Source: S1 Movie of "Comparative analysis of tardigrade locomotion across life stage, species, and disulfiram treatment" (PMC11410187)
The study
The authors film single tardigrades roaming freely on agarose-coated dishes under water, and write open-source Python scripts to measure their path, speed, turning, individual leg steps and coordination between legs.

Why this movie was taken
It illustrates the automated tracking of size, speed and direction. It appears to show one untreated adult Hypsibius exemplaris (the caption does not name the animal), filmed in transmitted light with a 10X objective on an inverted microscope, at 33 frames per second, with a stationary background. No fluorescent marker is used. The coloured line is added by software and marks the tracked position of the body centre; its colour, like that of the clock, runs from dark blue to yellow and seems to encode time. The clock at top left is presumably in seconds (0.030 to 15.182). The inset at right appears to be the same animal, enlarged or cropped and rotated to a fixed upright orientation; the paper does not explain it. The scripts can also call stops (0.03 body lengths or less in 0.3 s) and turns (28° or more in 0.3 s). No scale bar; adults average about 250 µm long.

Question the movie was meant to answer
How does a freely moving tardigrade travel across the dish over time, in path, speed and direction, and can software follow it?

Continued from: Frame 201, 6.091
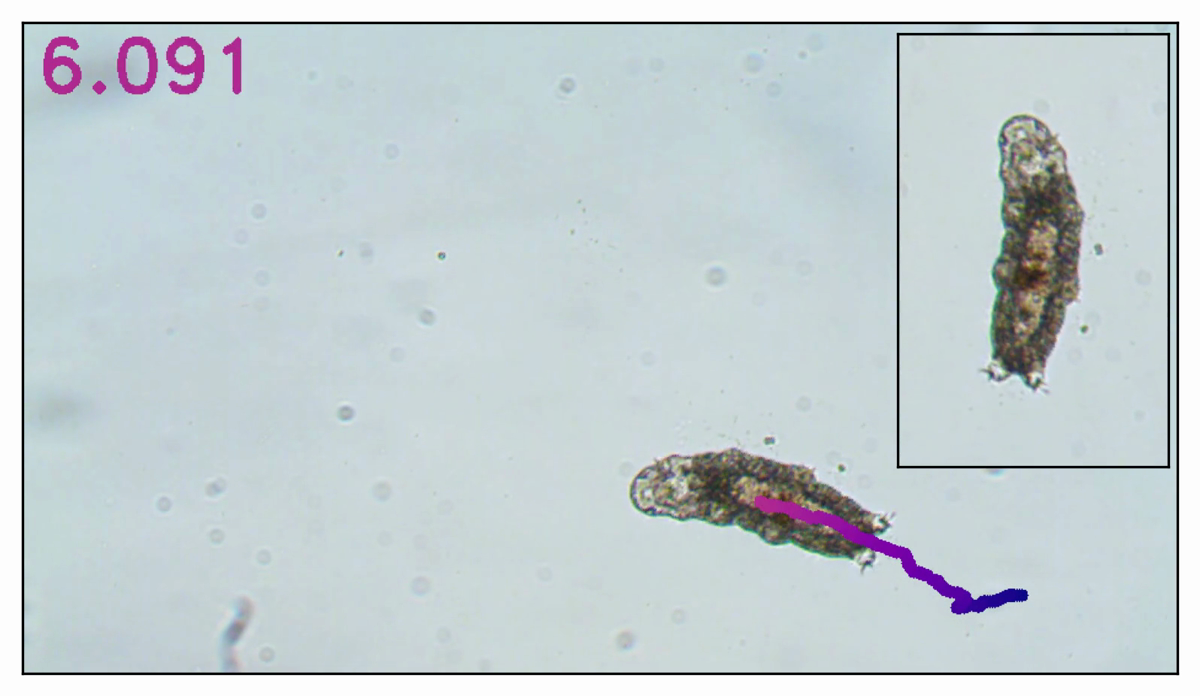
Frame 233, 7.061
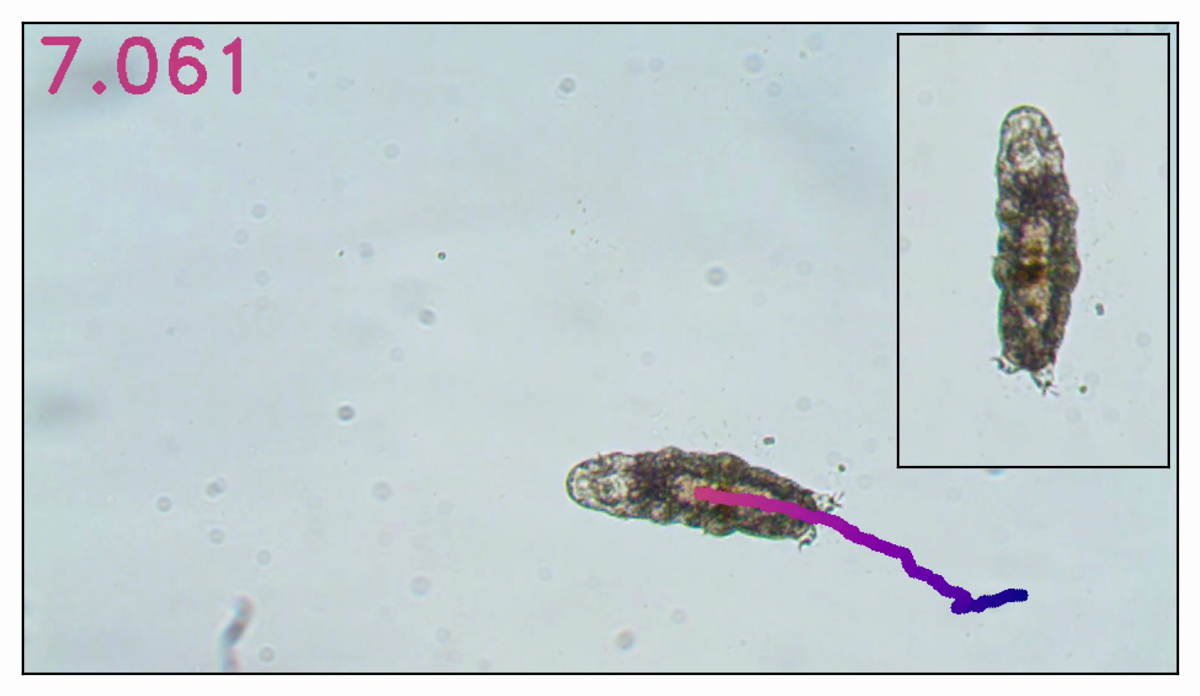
The tardigrade keeps walking and completes its gentle left steer, bringing its rear into line with its head. It gains a little under a quarter of a body length, with the path only a few degrees farther left, and never stops. The trunk stays bowed until about 6.91 s, then is nearly straight by 7.06 s as the rump shifts toward the outside of the bend. The head's leftward reach was thus followed by the whole body, without a separate turning pause.

The hind legs still swap as the body centre surges. The left finishes drawing in by 6.24 s, the right claws hold until 6.42 s and move up by 6.58 s, and the left is drawn in again after 6.91 s. This cycle seems slightly longer than the earlier 0.7 s.

A claw on the outer, right flank stays nearly fixed from about 6.58 to 6.91 s and has left that spot by 7.06 s. Releasing it, together with the left hind leg, probably let the trunk straighten, much as the outer leg's release seemed to do after the sharp turn.

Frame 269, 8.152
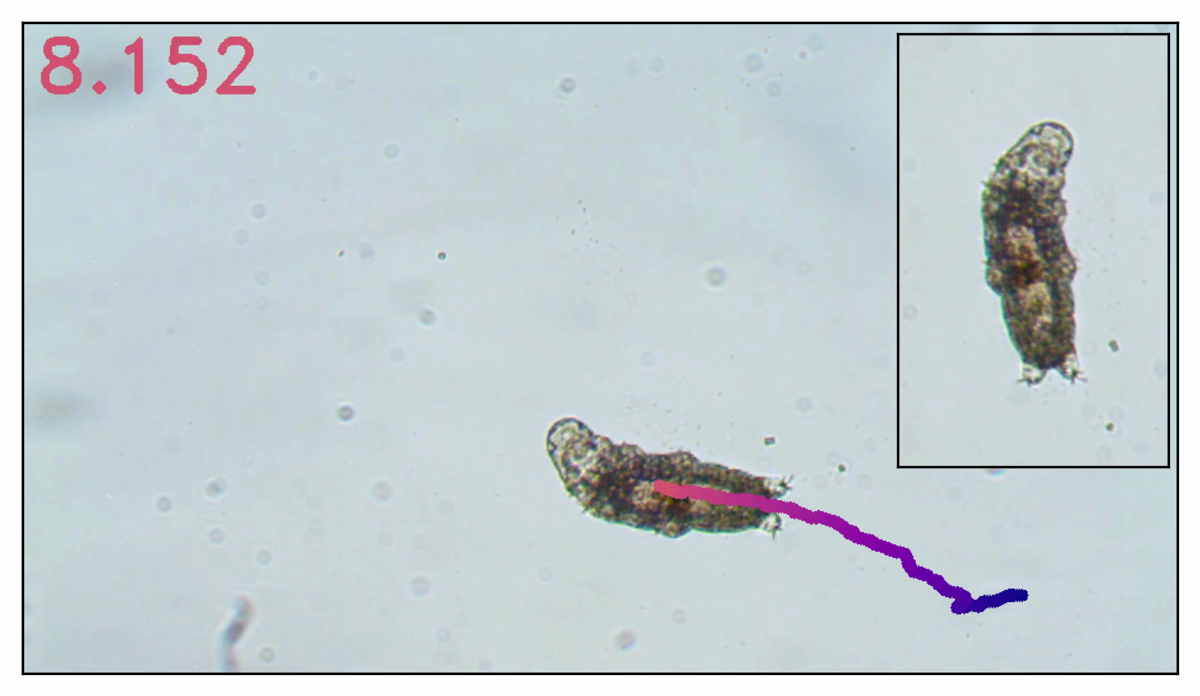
The tardigrade slows its walking and bends its front end sharply to its right, reversing the gentle leftward steer. Its body centre gains only about a sixth of a body length in 1.09 s, nearly stalling at about 7.2–7.35 s and again from about 7.6 to 8.0 s. The head starts to swing near 7.4 s, before the longer stall, and keeps going, while the rear holds its direction. Right-side trunk muscles probably shorten, as in the earlier sharp turn, though no Stop or Turn is labelled so far.

The hind-leg rhythm stretches rather than stops. The right leg is drawn in at about 7.45–7.55 s, and the left claws hold until about 8.1 s before that leg is drawn in by 8.15 s. The left leg's cycle thus lengthens from about 0.7 s to roughly 1.1 s, and the two clear surges still accompany hind-leg resets. Longer overlapping holds probably steady the rear while the head swings.

Mid-body claws on the inner, right flank also stay nearly fixed from about 7.55 to 8.1 s. Claws exposed on the outer, left flank near the front may be bracing, but whether the body will follow this bend is still open.

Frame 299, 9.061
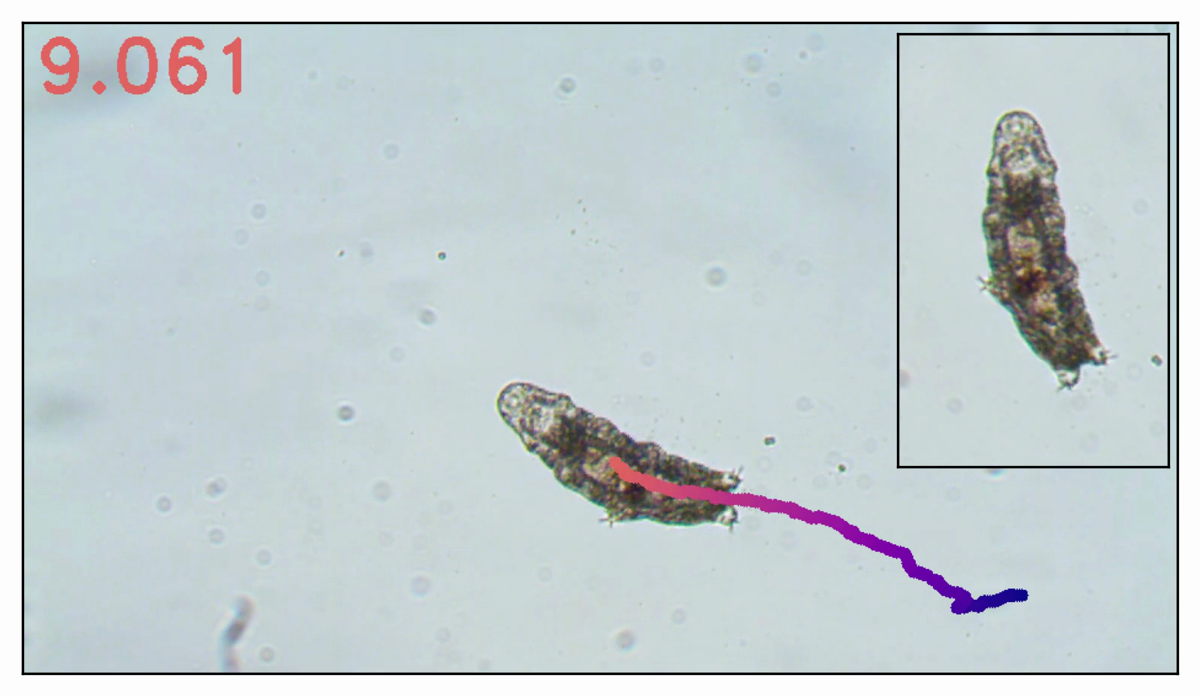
The tardigrade follows its rightward reach with the rest of its body, turning while it keeps walking. The body centre gains about a fifth of a body length in 0.9 s, and its path steepens to the right until it lies roughly 20–30° off the earlier track. The head extends first, then the sharp front bend opens into a shallow curve through the trunk. The rump still lags in its old direction. Right-side trunk muscles are probably relaxing at the front while hidden front legs pull along the new course. Unlike the first sharp turn, this one needed only a slowdown, and no Turn is labelled in these frames.

The right hind claws hold until about 8.52 s, then move up by 8.61 s during the first clear surge. The left leg next stretches behind and begins to draw in by 9.06 s as a second surge follows a near stall. Each leg's cycle is now about 0.9–1.1 s, still slower than in straight walking.

Mid-body claws appear on the outer, left flank from about 8.97 s, just before that surge, perhaps a newly planted leg.

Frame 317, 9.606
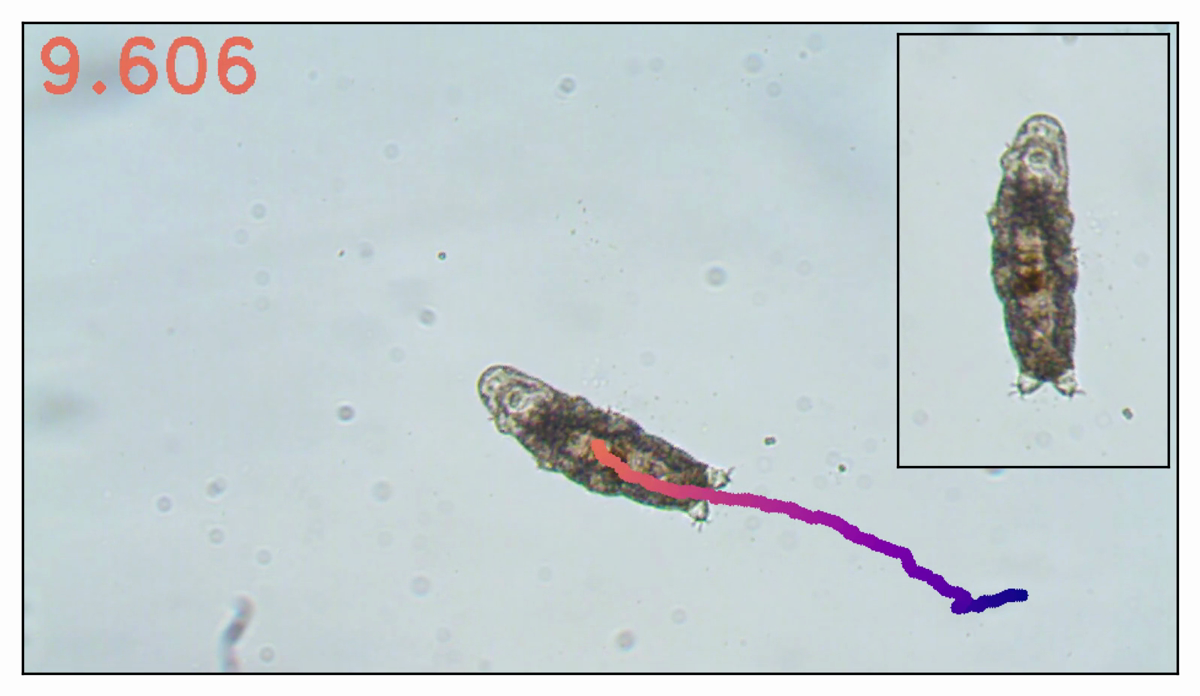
The tardigrade advances, then straightens its trunk almost in place, completing the rightward turn along its body. It gains about a tenth of a body length in 0.55 s. Most forward travel comes before about 9.33 s, as the left hind leg finishes drawing in and its claws move up. The head then hardly advances, while mid-body shifts toward the animal's right. This later displacement is largely a change of shape, so the tracked point moves without much walking.

The mid-body claws on the outer, left flank stay nearly fixed from 9.06 to 9.42 s while the trunk slides past, then disappear by 9.52 s as the bend flattens. This supports a newly planted leg, and a third release accompanying straightening strengthens the idea that outer legs brace the curve. Relaxing right-side muscles and pressurised body fluid probably restore the shape.

Both sets of hind claws are spread again by the end, probably an overlapping hold. A rounded left front leg bulges beside the head from about 9.52 s, perhaps beginning a step.

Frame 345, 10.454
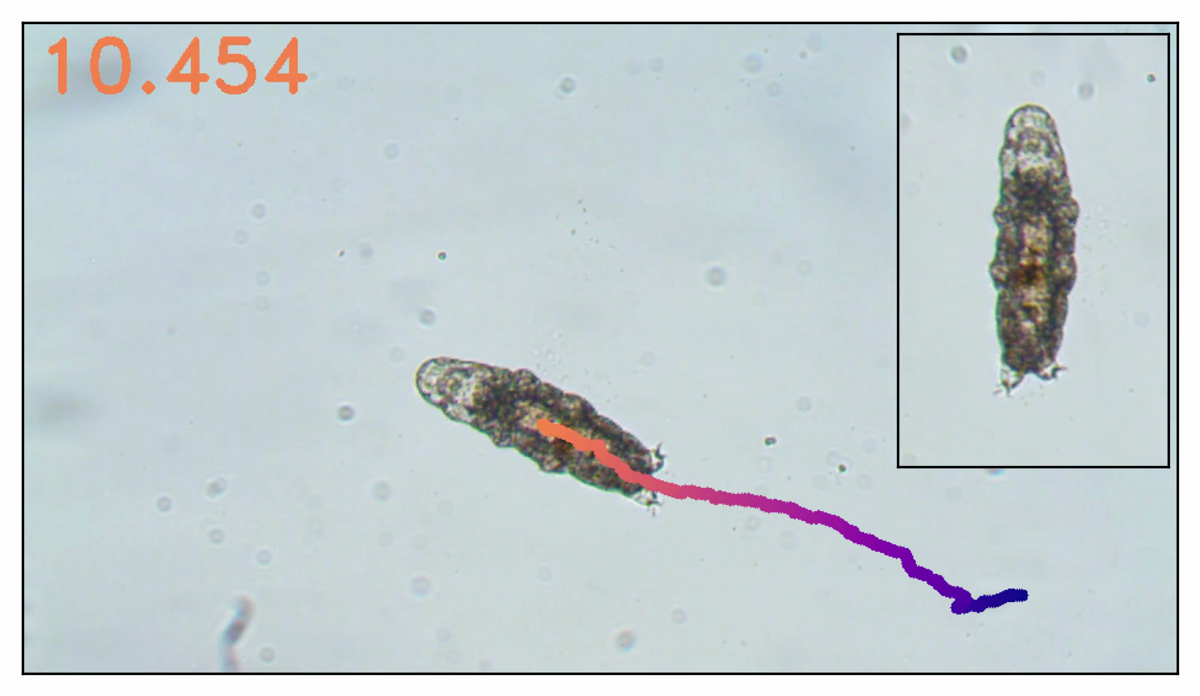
The tardigrade resumes pulsed walking at its earlier pace while its front end bends to the left, countering the recent rightward turn. It gains about a fifth of a body length in 0.85 s. The head has swung left by about 9.88 s and the trunk bows behind it, then opens and lengthens by 10.45 s. Left-side trunk muscles probably contract and then relax. The path bends left too, partly because the steep stretch before it came from mid-body straightening.

Clear advances of about 6% accompany hind-leg resets by 9.76 s (right), 10.03 s (left) and 10.45 s (right), with near stalls between. The right leg's cycle is back to about 0.7 s, consistent with coupled ganglion circuits recovering their straight-walking rhythm.

Mid-body claws on the left flank stay nearly fixed from 9.76 to about 10.3 s, then disappear. This leg lies inside the bend, so release during straightening is not unique to an outer brace; it may simply end an ordinary stance.

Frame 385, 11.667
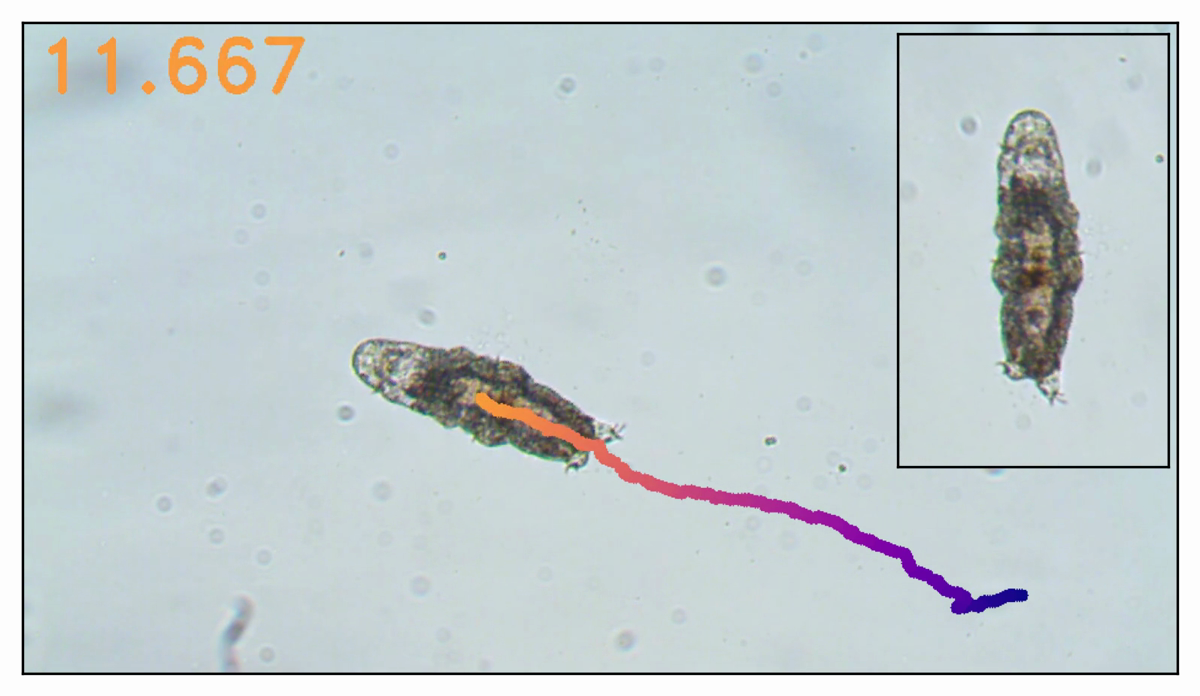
The tardigrade keeps walking steadily while its front end reaches left and then returns, so its course curves only a little. Its body centre gains about a quarter of a body length in 1.21 s without stopping. The head drifts left from about 10.7 s, leans farthest at about 11.3–11.45 s and bows the trunk, but swings back right by 11.67 s, leaving the body nearly straight and close to its earlier direction. The return comes during the strongest surge of this stretch, as the left hind leg resets. Left-side trunk muscles probably shorten and then relax, perhaps with a brief right-side pull. This supports the idea that a reach does not always commit the rear to a new course.

The hind-leg resets still coincide with the larger advances: left at about 10.8 s, right at about 11.1 s, left at about 11.45 s, with slower progress between. Each leg's cycle stays near 0.65–0.85 s, much as before, and the pair still works roughly half a cycle apart, as coupled ganglion circuits would predict. The right claws stay almost in place from about 11.2 to 11.67 s while the left leg resets, consistent with an anchor.

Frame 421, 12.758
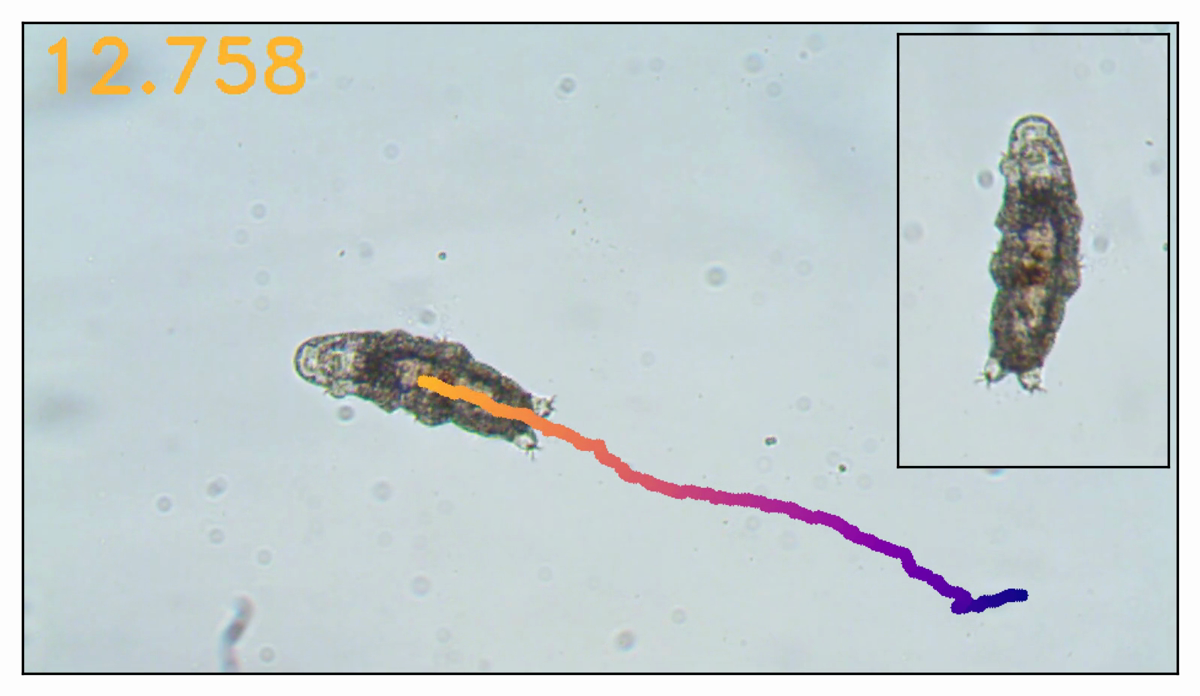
The tardigrade keeps walking without a labelled stop or turn, still in pulses, until it nearly stalls at about 12.45–12.65 s. Its body centre gains about a fifth of a body length in 1.09 s. The strongest pulse, at about 11.85 s, comes as the right hind leg is drawn in, and the next begins at about 12.15 s as the left follows.

During the near-stall both sets of hind claws stay nearly fixed, and forward motion resumes at about 12.73 s as the right leg releases, roughly 0.9 s after its last reset, so its cycle has lengthened. Overlapping holds may tether the rump. But mid-body claws on both flanks also go out of sight by about 12.33 s and reappear near 12.55 s about a fifth of a body length farther forward. Both of those legs were therefore probably swinging at once, and the loss of their push could explain the lull just as well.

The head leans left by 12.39 s, then partly swings back, leaving the trunk bowed left. Left-side trunk muscles probably shorten and then partly relax; the path has so far shifted only slightly.

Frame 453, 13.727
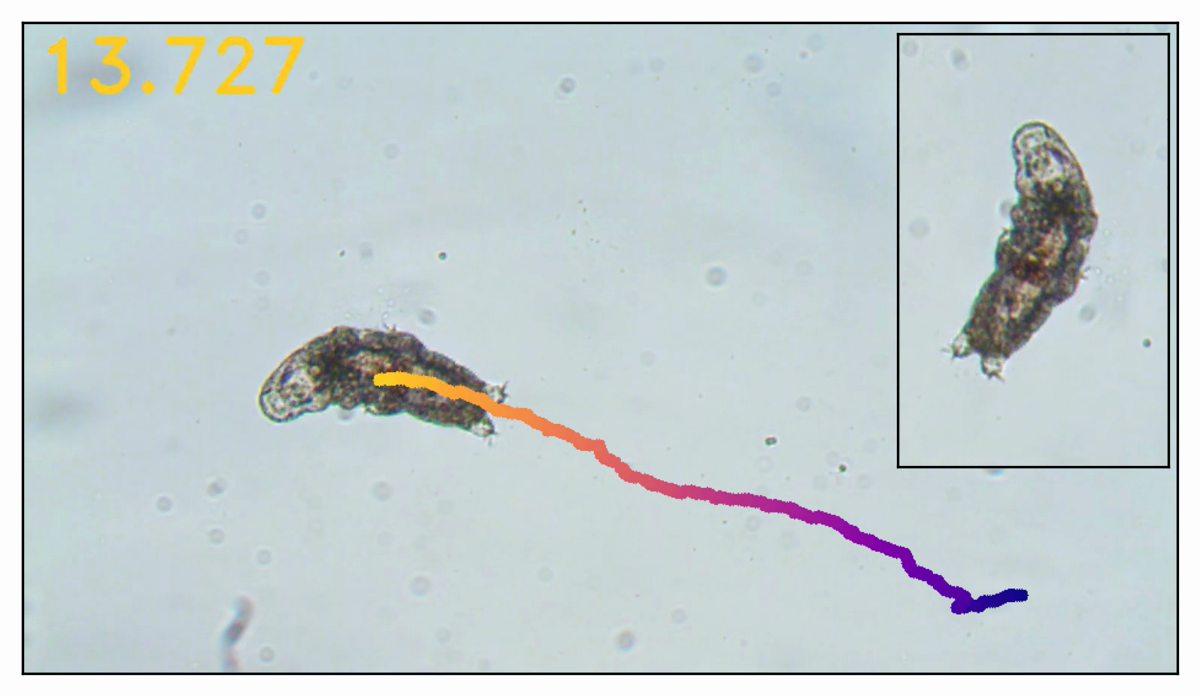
The tardigrade bends its front end strongly to its left, slowing but not triggering a stop or turn label. It gains about a sixth of a body length in 0.97 s, nearly stalling from about 13.3 to 13.6 s. The head swings through about 30° between 12.8 and 13.5 s, then reaches out along its new direction while the rump keeps the old one. Left-side trunk muscles probably shorten, with the pressurised body fluid helping extend the head. The path has begun to curve left too, partly because the body's shape is changing.

The right hind leg has moved up by about 12.8 s and the left by about 13.2 s. Both sets of claws then hold throughout the near-stall, and a surge follows as the right leg is drawn in by 13.73 s. This repeat supports a brief overlapping anchor, though front-leg pull remains mostly hidden. The mid-body leg on the outer, right flank does not hold throughout: its claws stay put until 13.39 s, vanish, and reappear by 13.67 s about a fifth of a body length farther forward. It therefore steps during the lull, and the hind leg behind it lets go only once it has landed. Whether the rear will follow the bend is still open.

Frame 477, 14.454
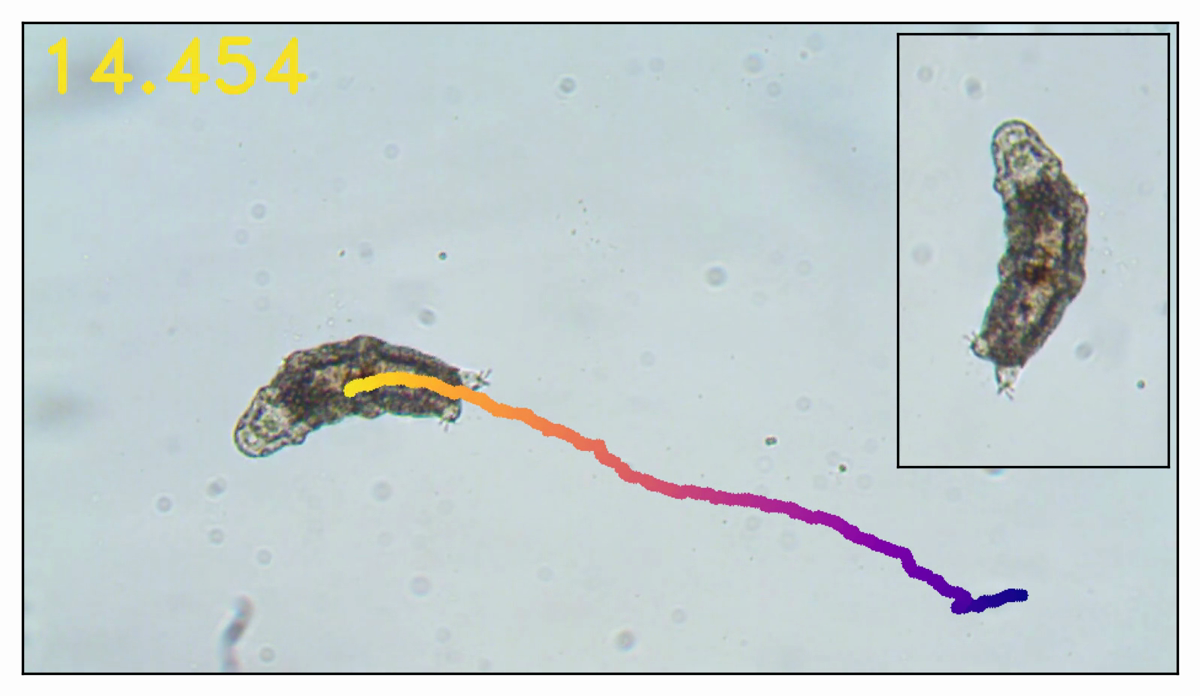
The tardigrade follows its leftward reach, so this was a true change of course. After barely moving from about 13.85 to 13.97 s, it resumes walking and gains about a tenth of a body length overall. Its head leads and its path bends left of its earlier track. The sharp front bend spreads into a shallow curve through the trunk and the rump begins to swing round. Front left-side muscles are probably relaxing while hidden front legs pull along the new heading; a rounded left front leg shows beside the head at 14.33 s, perhaps stepping.

The right hind claws finish moving up by 13.85 s and then hold. The left claws hold until about 14.09 s and move up by 14.33 s, roughly 1.0 s after their last reset, so the rhythm again slows during bending. The lull again falls when both hold, although some advance precedes the left leg's release.

Right mid-body claws stay fixed until 14.33 s as the trunk slides past and are gone by 14.45 s, consistent with a long stance on the outer flank.

